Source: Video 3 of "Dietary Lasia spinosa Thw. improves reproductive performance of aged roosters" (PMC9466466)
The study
The authors fed 500-day-old Guangxi Partridge roosters a basal diet with 0, 2 or 4% powdered rhizome of the plant Lasia spinosa (groups LST0, LST2, LST4) for 44 days (7 of adaptation, 37 of experiment), then compared semen, testes, blood and fertility.

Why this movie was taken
It is a representative recording from computer-aided sperm analysis (HTM-IVOS II) at the end of the experiment. Semen was collected by abdominal massage. The frames are a single greyscale field with sperm bright on a dark background; no fluorescent marker or colour code is described for the video. The group is unsure: the printed captions of all three videos say LST0, but the text says they show each group in turn, so this third one is probably LST4 (4% powder). Frame interval and scale are not given, and no clock or scale bar is visible in the frames supplied.

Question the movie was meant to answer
How do the sperm of a rooster from this diet group move at the end of the feeding period, and what share of them move?

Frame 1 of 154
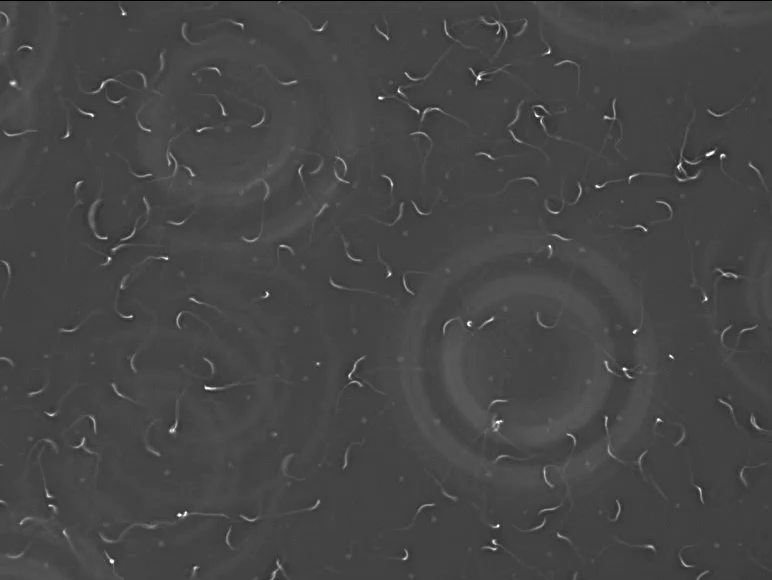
These are ejaculated rooster sperm, diluted enough that most lie singly and can be tracked. Fowl sperm are thread-like: a slender, gently curved head holds condensed DNA beneath a small acrosome, a short midpiece carries the mitochondria, and a long 9+2 flagellum drives the cell. Here the brighter arcs are probably head plus midpiece, and the much fainter threads trailing from many of them are flagella.

In general, dynein motors burn ATP to slide the flagellar microtubules, and the resulting bending waves push the cell forward. In the hen, this swimming helps sperm pass the vagina and reach the storage tubules. Ageing tends to weaken it, partly because fowl sperm membranes are rich in polyunsaturated fats and vulnerable to oxidation. The recording samples how sperm from an old rooster, probably on the 4% diet, swim and what share of them move.

At this moment the cells point in all directions, with no shared alignment. Many have curved or hooked front ends, and a few meet or overlap in small knots, through either crossing or real sticking. Compact bright spots may be heads seen end-on or tightly bent. Shape alone cannot separate swimmers from immotile cells, so motility remains unknown until positions change.

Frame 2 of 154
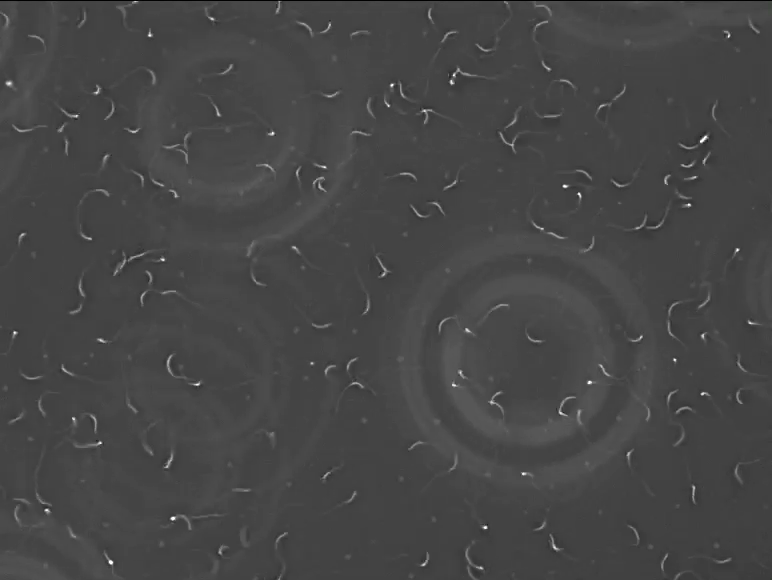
Most of these sperm are swimming. Only about one front in six still lies on its earlier place, so few cells can be matched with confidence. A minority stay close to where they were, including a bright-tipped cell near the lower left edge. Displaced and stationary cells lie side by side, which argues against bulk flow and for self-propulsion: dynein is probably driving flagellar waves in most cells, fuelled by ATP. The beat itself is not resolved.

The stationary cells may be dead, out of ATP, or alive but held to the glass; one step cannot separate these. Several knots, including the one at the upper right, have loosened into separate cells, which favours chance crossings over firm sticking there. The time between these two images is not given and may be long, so such thorough reshuffling does not show that the cells are fast. A motile percentage needs longer tracks.

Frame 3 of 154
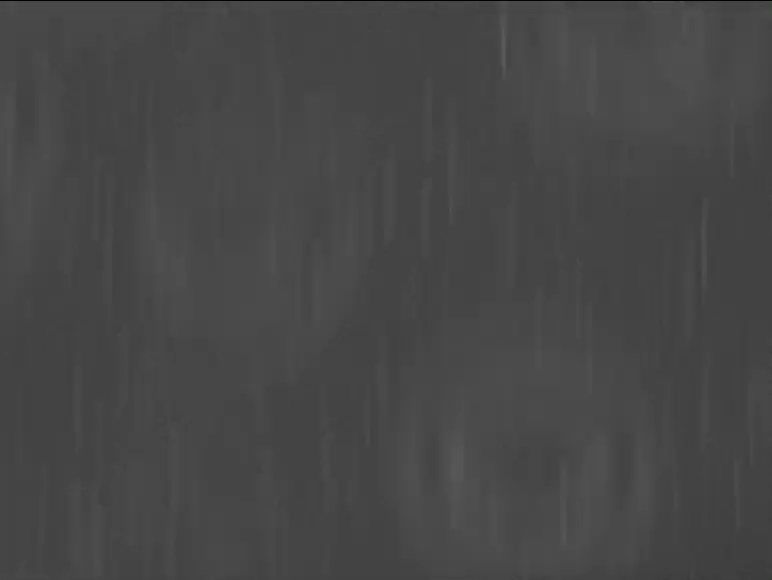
The sperm cannot be read for motility here: every cell is drawn out into a parallel streak of about the same length. Self-propelled sperm, which pointed in all directions a moment ago, would not all turn onto one axis and match speed within one step. The broad out-of-focus rings smear along the same axis, so the whole sample was probably shifted under the objective during the exposure rather than the cells being carried by a current in the fluid. This blur says nothing about whether flagellar beating changed, and the faded cells have not been lost.

Sperm analysers commonly sample several fields per ejaculate to estimate the motile share, so the operator is probably moving to new cells. If so, the swimmers and stationary cells seen earlier cannot be followed further, and tracking must restart. Just after such a move, fluid may still drift and carry dead sperm, so common displacement should not be counted as swimming.

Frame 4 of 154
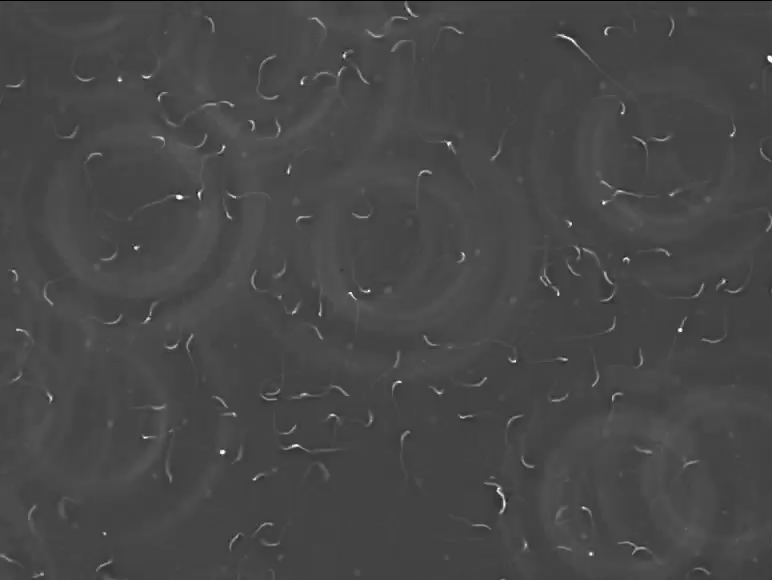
These sperm are back in view as separate cells pointing in all directions, probably in a new field of the same ejaculate. Their return to sharp outlines supports a shift of the sample during the exposure. Strong shear through the fluid would tend to line up such long, thin cells, and no common alignment remains, although slow drift cannot be excluded.

Several cells now show a long faint flagellum behind the curved front end. Some flagella are nearly straight and others bow gently, but a single instant cannot tell a passing beat wave from the resting curve of an inactive tail. The sharply hooked fronts could likewise be tilted heads, active bending or a bent neck, a known sperm defect. Cells lie in close pairs or a kinked clump in places, by crossing or sticking. Motility in this field awaits the next positions.

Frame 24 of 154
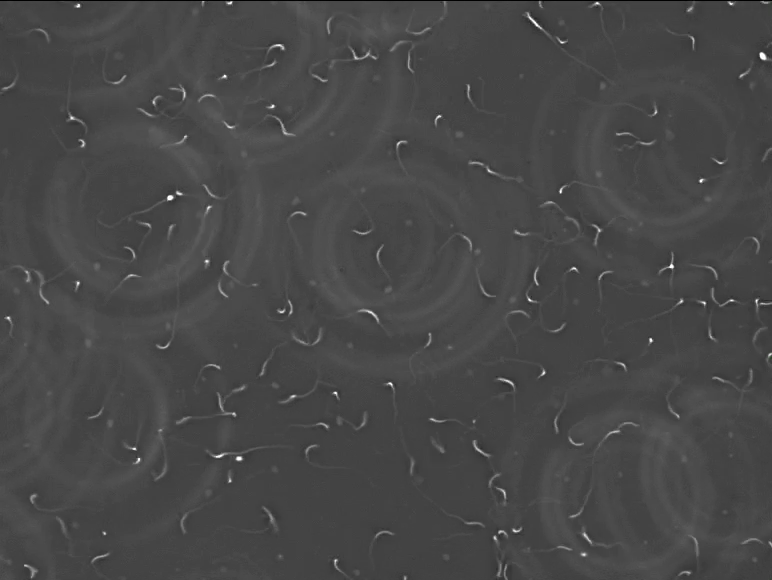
Most sperm in this field are swimming, and they can be followed from one frame to the next because about seven in ten fronts still overlap their previous place. Of the cells that could be followed for ten frames, about half advanced more than roughly one front length (head plus midpiece), while about one in ten hardly moved. Passive drift is small: a bright-headed cell left of centre and a bright body at the right edge creep one way, while a small bright spot moves the opposite way. Fluid flow therefore cannot account for the dispersal, and flagella driven by dynein probably do.

Motility is graded rather than all-or-none. A long sperm below and left of centre advances head first with its flagellum trailing, about as far as or farther than the typical followed cell, and a thick-fronted one near the upper right edge keeps a similar steady heading as its front swings from side to side. Other fronts flex or sweep without getting anywhere, through adhesion, an asymmetric beat or weak thrust.

The kinked clump toward the lower right keeps splaying and regrouping without fully dispersing. Live cells may be entangled or partly stuck there, although passing swimmers could contribute.

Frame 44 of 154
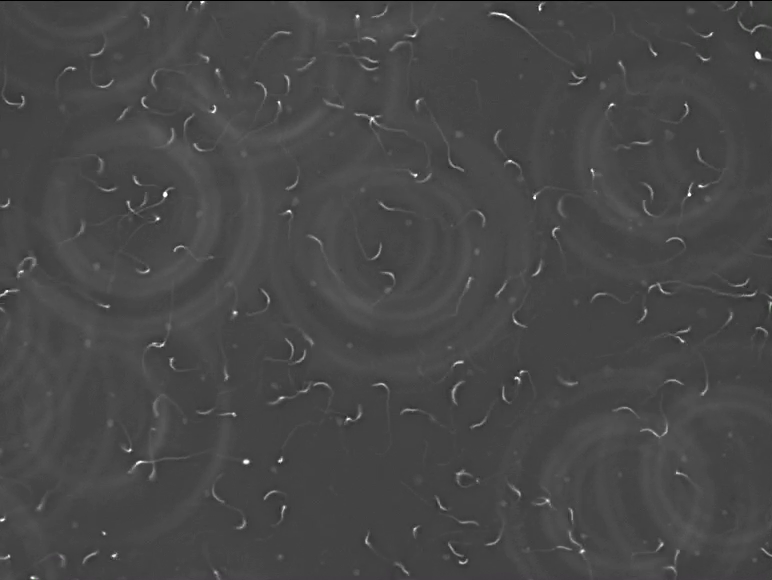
Most of these sperm are still swimming, and the distance that followed cells cover in ten frames has not fallen, so the cells probably still have enough ATP and intact axonemes to sustain beating.

Some members can be followed throughout. A bright-fronted cell on the right advances steadily along a nearly straight path, its flagellum trailing, while the thick-fronted sperm near the upper right edge keeps its own, unrelated heading across the field. Such sustained, independent headings fit self-propulsion rather than drift. A bright-headed cell near the lower right edge hardly moves, so it is inactive or held to the glass.

The kinked clump I thought might be entangled has come apart, which favours temporary crossing or weak contact. Near the right edge, several long cells now lie almost parallel and remain so over several frames, perhaps loosely entangled. A tightly looped sperm near the old clump may be turning sharply or have a coiled flagellum.

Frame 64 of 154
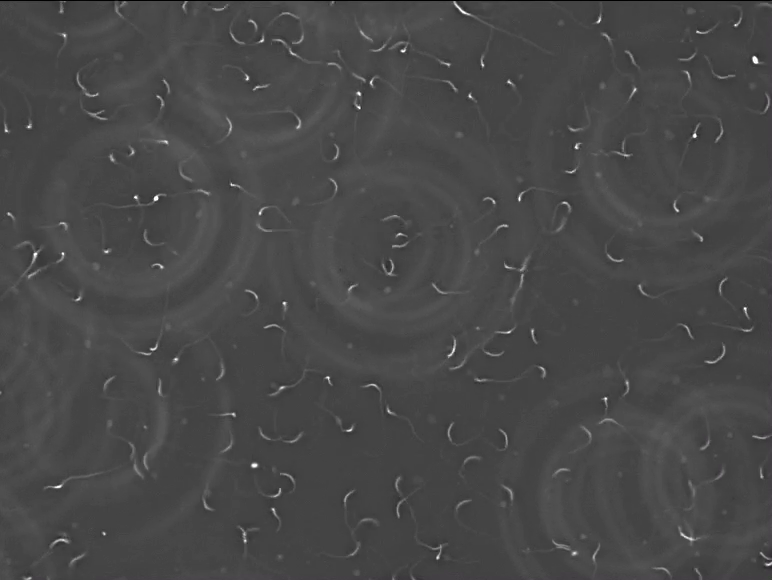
Most sperm keep swimming, and the cells that can be followed show a wide range of powers. The long cells I suspected were entangled near the right edge were separate: two swim the same way, front first with flagella trailing, but one covers about seven times the distance and leaves the other behind. A common current would not separate them like that, so unequal flagellar thrust is the likelier cause, through differences in ATP supply, axoneme condition or drag at the glass.

Two other sperm keep steady headings. The bright-fronted one continues along its line, and a long cell in the lower left pulls away from a round bright body that barely moves, so that body was not its head. A bow-tailed sperm right of centre hardly advances while its front changes angle, suggesting weak beating or partial attachment.

The looped sperm near the old clump straightened within a couple of frames and moved off with its flagellum trailing, so it was probably turning tightly rather than carrying a coiled flagellum.

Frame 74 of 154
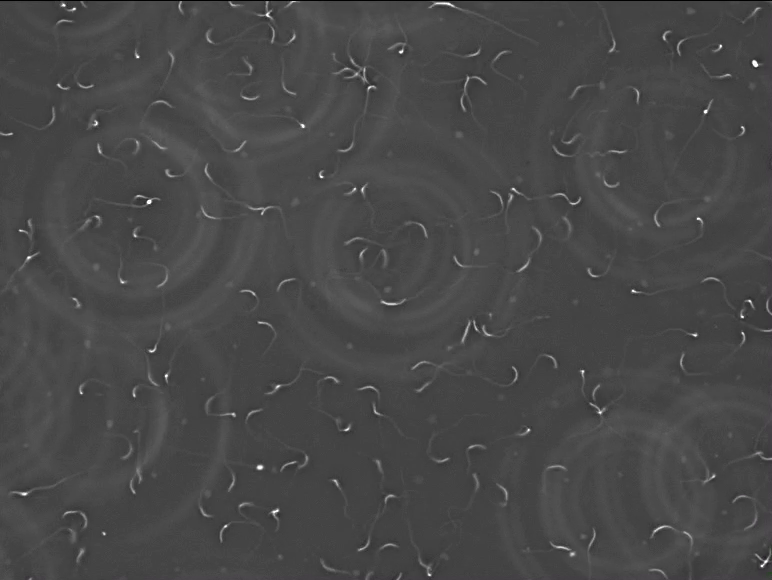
Most of these sperm kept swimming in the first part of this interval, and nothing shows that they then stopped. Every cell in the field, fast or slow, holds its position and bend together over the last few frames. Independent flagella would not all halt mid-bend at once, so the recording has probably repeated one image. Counting that pause as lost motility would wrongly suggest an ATP failure.

Before it, the steady swimmers kept their headings: the bright-headed sperm near the upper right and the long cell in the lower left each advanced front first, in different directions, as self-propulsion predicts. Several hook-fronted cells below and left of centre kept almost the same place while neighbours dispersed. They are probably inactive or stuck to the glass.

Several sperm also converged into a star-like knot above centre, gathering around two that had hardly moved beforehand. Swimmers catching on or crossing held cells could explain it, as could head-to-head sticking, and the pause hides whether they separate.

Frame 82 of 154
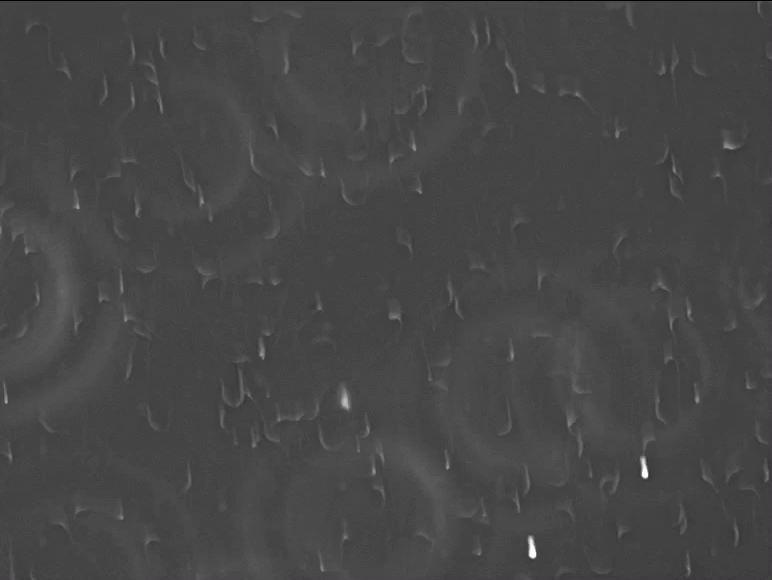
These sperm give no motility reading over this interval. Every cell holds the same position and bend until the final step, including those in the star-like knot. A hold ending so abruptly strengthens the view that one image was repeated, probably while the analyser finished this field, and it argues against a collective loss of ATP or beating.

In the final step a different group of sperm appears, smeared along one axis. The surroundings have changed too: three compact bright bodies that were not there before are smeared with them. So this is probably a new field of the same ejaculate arriving under the objective. The smeared cells still point in many directions: fronts lying along the motion remain narrow and bright, while those lying across it spread into faint, broad patches. That fits movement of the sample better than strong shear, which would tend to align such thread-like cells. The fainter flagella are mostly lost to the blur, not to damage.

Whether the star-like knot was sticking or chance crossing cannot now be settled. Swimmers clearly predominated in the field just left.

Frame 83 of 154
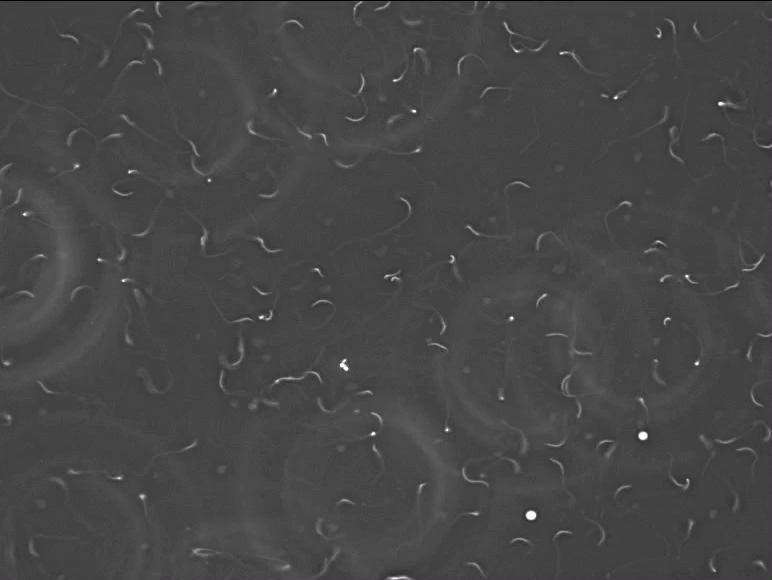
These sperm are a fresh sample of the ejaculate, back in focus and pointing in all directions, but this step cannot yet show which of them swim. Many can be paired with their smeared images, displaced by about the same distance along one axis whatever way they face. The out-of-focus rings and the compact bright bodies shift by that same distance, so the final part of a stage move carried everything together and none of this displacement is propulsion.

The three compact, very bright bodies, two round and one lobed, have no obvious flagellum of their own and may be non-sperm cells, droplets or debris. If they lack propulsion, they will help separate residual drift from swimming.

Many sperm carry curved fronts and some show long, faint flagella, but whether those bends are active beats needs the next positions.

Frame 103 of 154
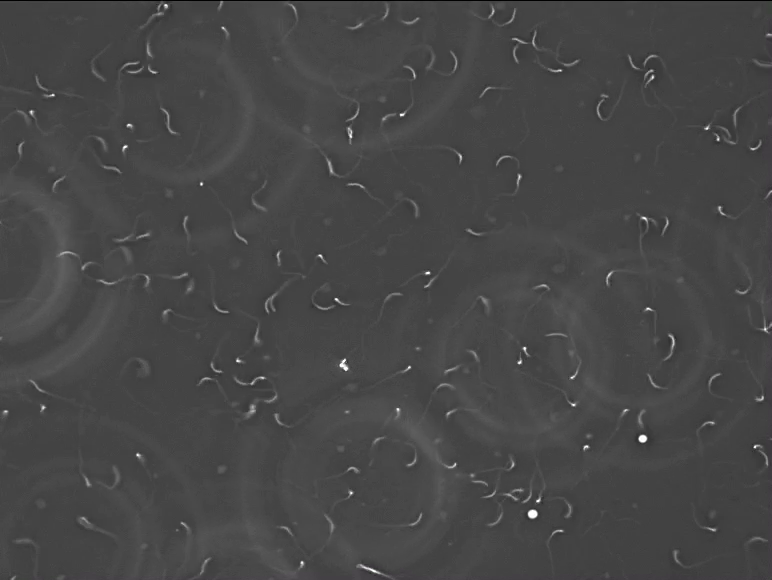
Most sperm in this fresh sample are swimming, so strong motility is not confined to the earlier fields. The three compact bright bodies show little net shift, and not in a common direction, while about half of the sperm that can be followed advance more than roughly one front length in ten frames. Residual flow is therefore negligible, and dynein-driven flagella are the likely cause of the dispersal.

Graded motility recurs here. Near the paired optical rings, one bright-headed sperm advances slowly, front first with its flagellum trailing, while a thicker curved cell to its right creeps the opposite way; low thrust or drag at the glass could explain both. Between them and nearby, other cells stay put: a short arc keeps its place and shape, as an inactive cell would, and a bright-headed cell holds its front nearly fixed, probably dead or stuck to the glass.

Several sperm have gathered beside the lower round body, by chance crossing or weak sticking. About one in ten of the cells followed hardly moves at all, so swimmers clearly outnumber immotile cells.

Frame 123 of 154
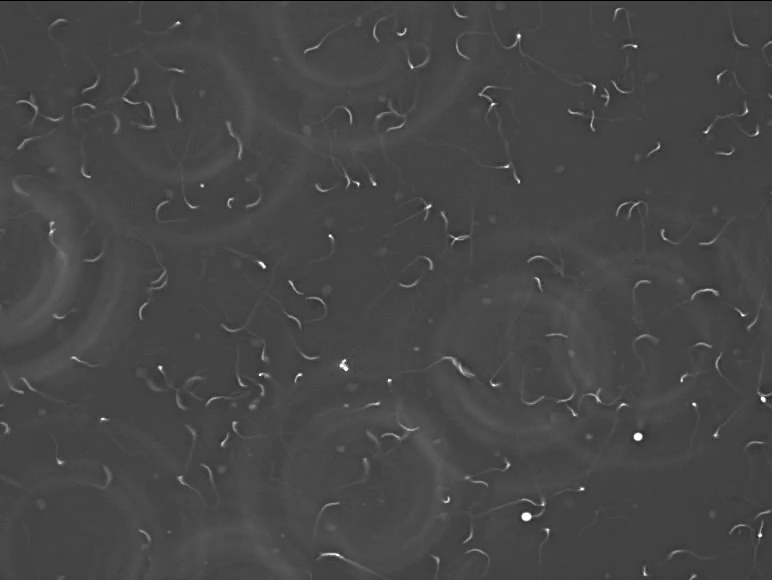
Most of these sperm are still swimming, with no clear decline, so their ATP supply and axonemes are probably still sustaining the beat. The two round bodies creep the same way by less than their own width and the lobed one stays put, probably stuck to the glass; a slight local drift is possible, but far too slow to scatter the sperm.

The group beside the lower round body has mostly dispersed, favouring chance crossing over sticking. At the bottom edge, a thick-fronted sperm makes steady headway at about the typical rate, its flagellum trailing and its long front swinging from side to side, while the short arc by the paired rings keeps its place and shape, as an inactive or attached cell would.

Above the lobed body, two sperm overlap, their fronts forming a hairpin and then a ring, with two flagella leaving in different directions. One then pulls clear, and the other stays curled where it was. They had crossed rather than stuck, and the curled cell is probably turning tightly or held.

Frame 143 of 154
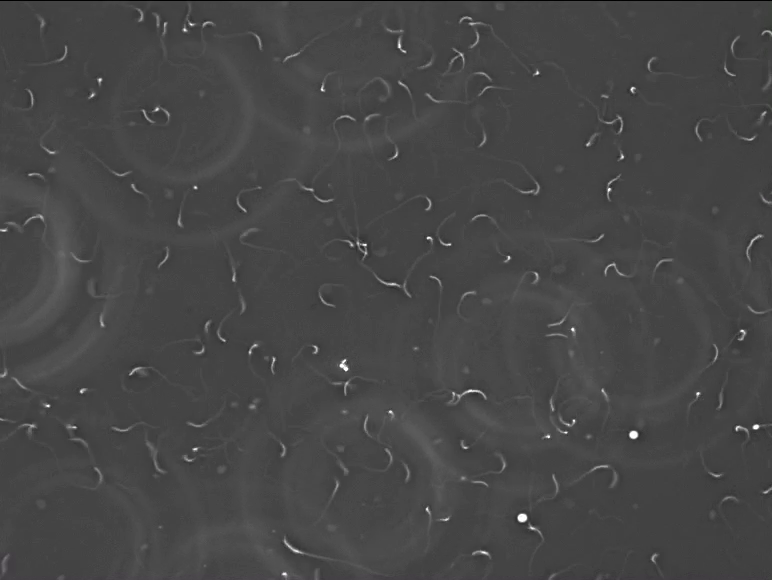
Most sperm are still swimming, so motility holds late in this recording. The round bodies again creep together by less than their width, too little to explain the dispersal.

The looped sperm above the lobed body can now be followed: its bright front moves counterclockwise through about half a turn while the loop shifts by only about one front length. This is one sperm circling. An asymmetric beat, a permanently bent flagellum or contact with the glass could turn thrust into rotation without progress; in mouse sperm, an asymmetric beat without rolling gives circular paths [PMC4354980].

To its left, another sperm barely advances although its front repeatedly changes bend, so it is probably alive but held or weakly beating. Above both, a bright-headed sperm travels rightward, front swinging and flagellum trailing, at about four front lengths in ten frames, so strong and ineffective swimmers lie side by side. The thick-fronted cell at the bottom edge also keeps its heading. The short arc by the paired rings remains inactive or attached.

Thus movement alone does not mean progressive motility. A fresh knot above the looped sperm could be crossing or sticking.

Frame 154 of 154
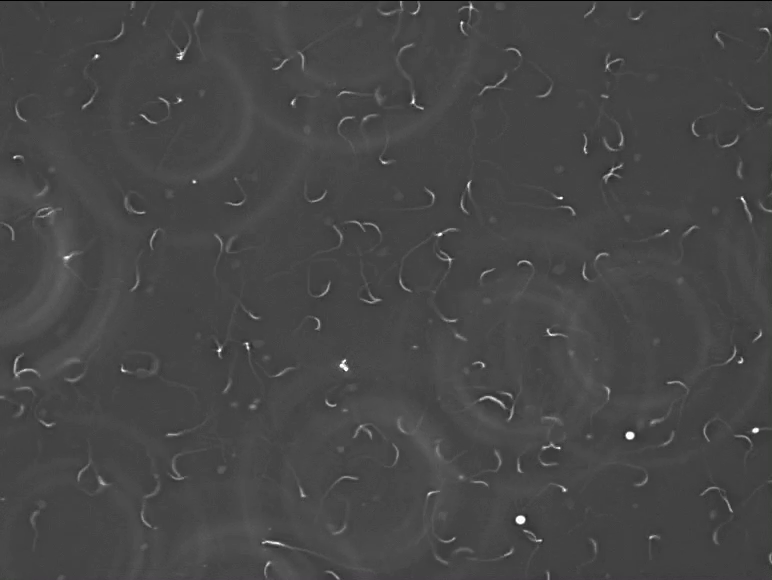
Most of these sperm are still swimming at the end, with at most a slight loss of progress in this field, so there is no clear sign of failing energy supply; the round bodies again creep too little for flow to explain the dispersal. The knot above the circling sperm broke up quickly, so chance crossing or weak contact fits it better than firm sticking. The circling cell turns by about another quarter circle with little progress.

To its upper right, a long-tailed sperm holds its place while its front goes from hooked to straight and back: its axoneme probably still bends, but the cell is held or weakly driven. Two neighbouring arcs in the upper middle keep their shape and place, as inactive or attached cells would. The thick-fronted cell at the bottom edge still advances, flagellum trailing.

The recording therefore shows predominantly motile sperm. Of the cells that could be followed for ten frames, about half progressed by more than roughly one front length, and about one in ten hardly moved; the rest crept, circled or flexed in place. Attributing this motility to the diet requires a secure label and replicate birds.

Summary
Rooster sperm are thread-like cells. In general, dynein burns ATP to bend the flagellum and push the head forward, which in the hen helps sperm reach the storage tubules. No frame interval is given, so times are frame numbers.

The recording probably samples three fields of one ejaculate. In the first (frames 1–2), most cells changed place, but the two images are probably far apart in time, so speed cannot be read. Frame 3 smeared as the sample moved. In the second (frame 4 to about 71), most sperm swam in unrelated directions, some kept steady headings, others flexed or swept in place, and a few stayed put. One image was then repeated from about frame 71 to 81, so that stillness was not lost motility; both companion recordings hold in the same way before a change of field.

Frame 82 shows the third field arriving. Most of its sperm swam through frame 154, while the two round bodies only crept, so flow was too slow to explain the dispersal. Progress fell at most slightly, so energy supply was probably sufficient.

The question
Largely answered for this one recording. Most sperm were motile. Of cells that could be followed for ten frames (about three quarters of all cell positions in frames 4–60 and 84–150), about half advanced more than 1.2 front lengths (head plus midpiece), about a quarter advanced less than 0.6, and about one in ten less than a quarter of a front length. The fastest tenth covered about three front lengths or more. These shares are estimates: fast cells are lost more easily, crossing cells can be confused, and the cut-offs are not the analyser's. Frames 3 and 72–82 give no motility reading.

Speed is unknown without scale or interval. Measured the same way, about 30% advanced that far in part of Video 1 and about 80% in part of Video 2, so this recording lies between them. That assumes equal frame spacing and magnification. With one recording each, two companions captioned LST0 and an uncertain label here, it cannot show a diet effect.

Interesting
1. Two swimmers, one in each of two fields (4–74 and 93–154), had fronts about twice as long and three to four times as bright in total as the typical front, sometimes forked at the tip. They advanced steadily as the front swung from side to side, at about the typical rate. Two sperm swimming side by side or a giant, perhaps diploid, sperm could explain this. I am sure of the size, not the cause. DNA staining with higher magnification would separate them.

2. One sperm turned about three quarters of a circle almost in place (123–154), and others bent without advancing. Asymmetric beating, perhaps calcium-related, a bent flagellum or adhesion could be responsible; in mouse sperm, asymmetric beating without rolling gives circular paths [PMC4354980]. I am fairly sure of the circling, but not its cause. Deeper chambers, non-stick glass and calcium imaging or buffering would separate these.

3. Sperm repeatedly met in knots, and several dispersed (103–123 and 143–154). The star-like one (65–71) gathered around two cells that hardly moved. Chance crossing, helped by held cells, is likeliest; weak head adhesion remains possible, with low confidence. Comparing knot frequency and duration with simulated random crossings across dilutions, alongside imaging at several depths, would test it.

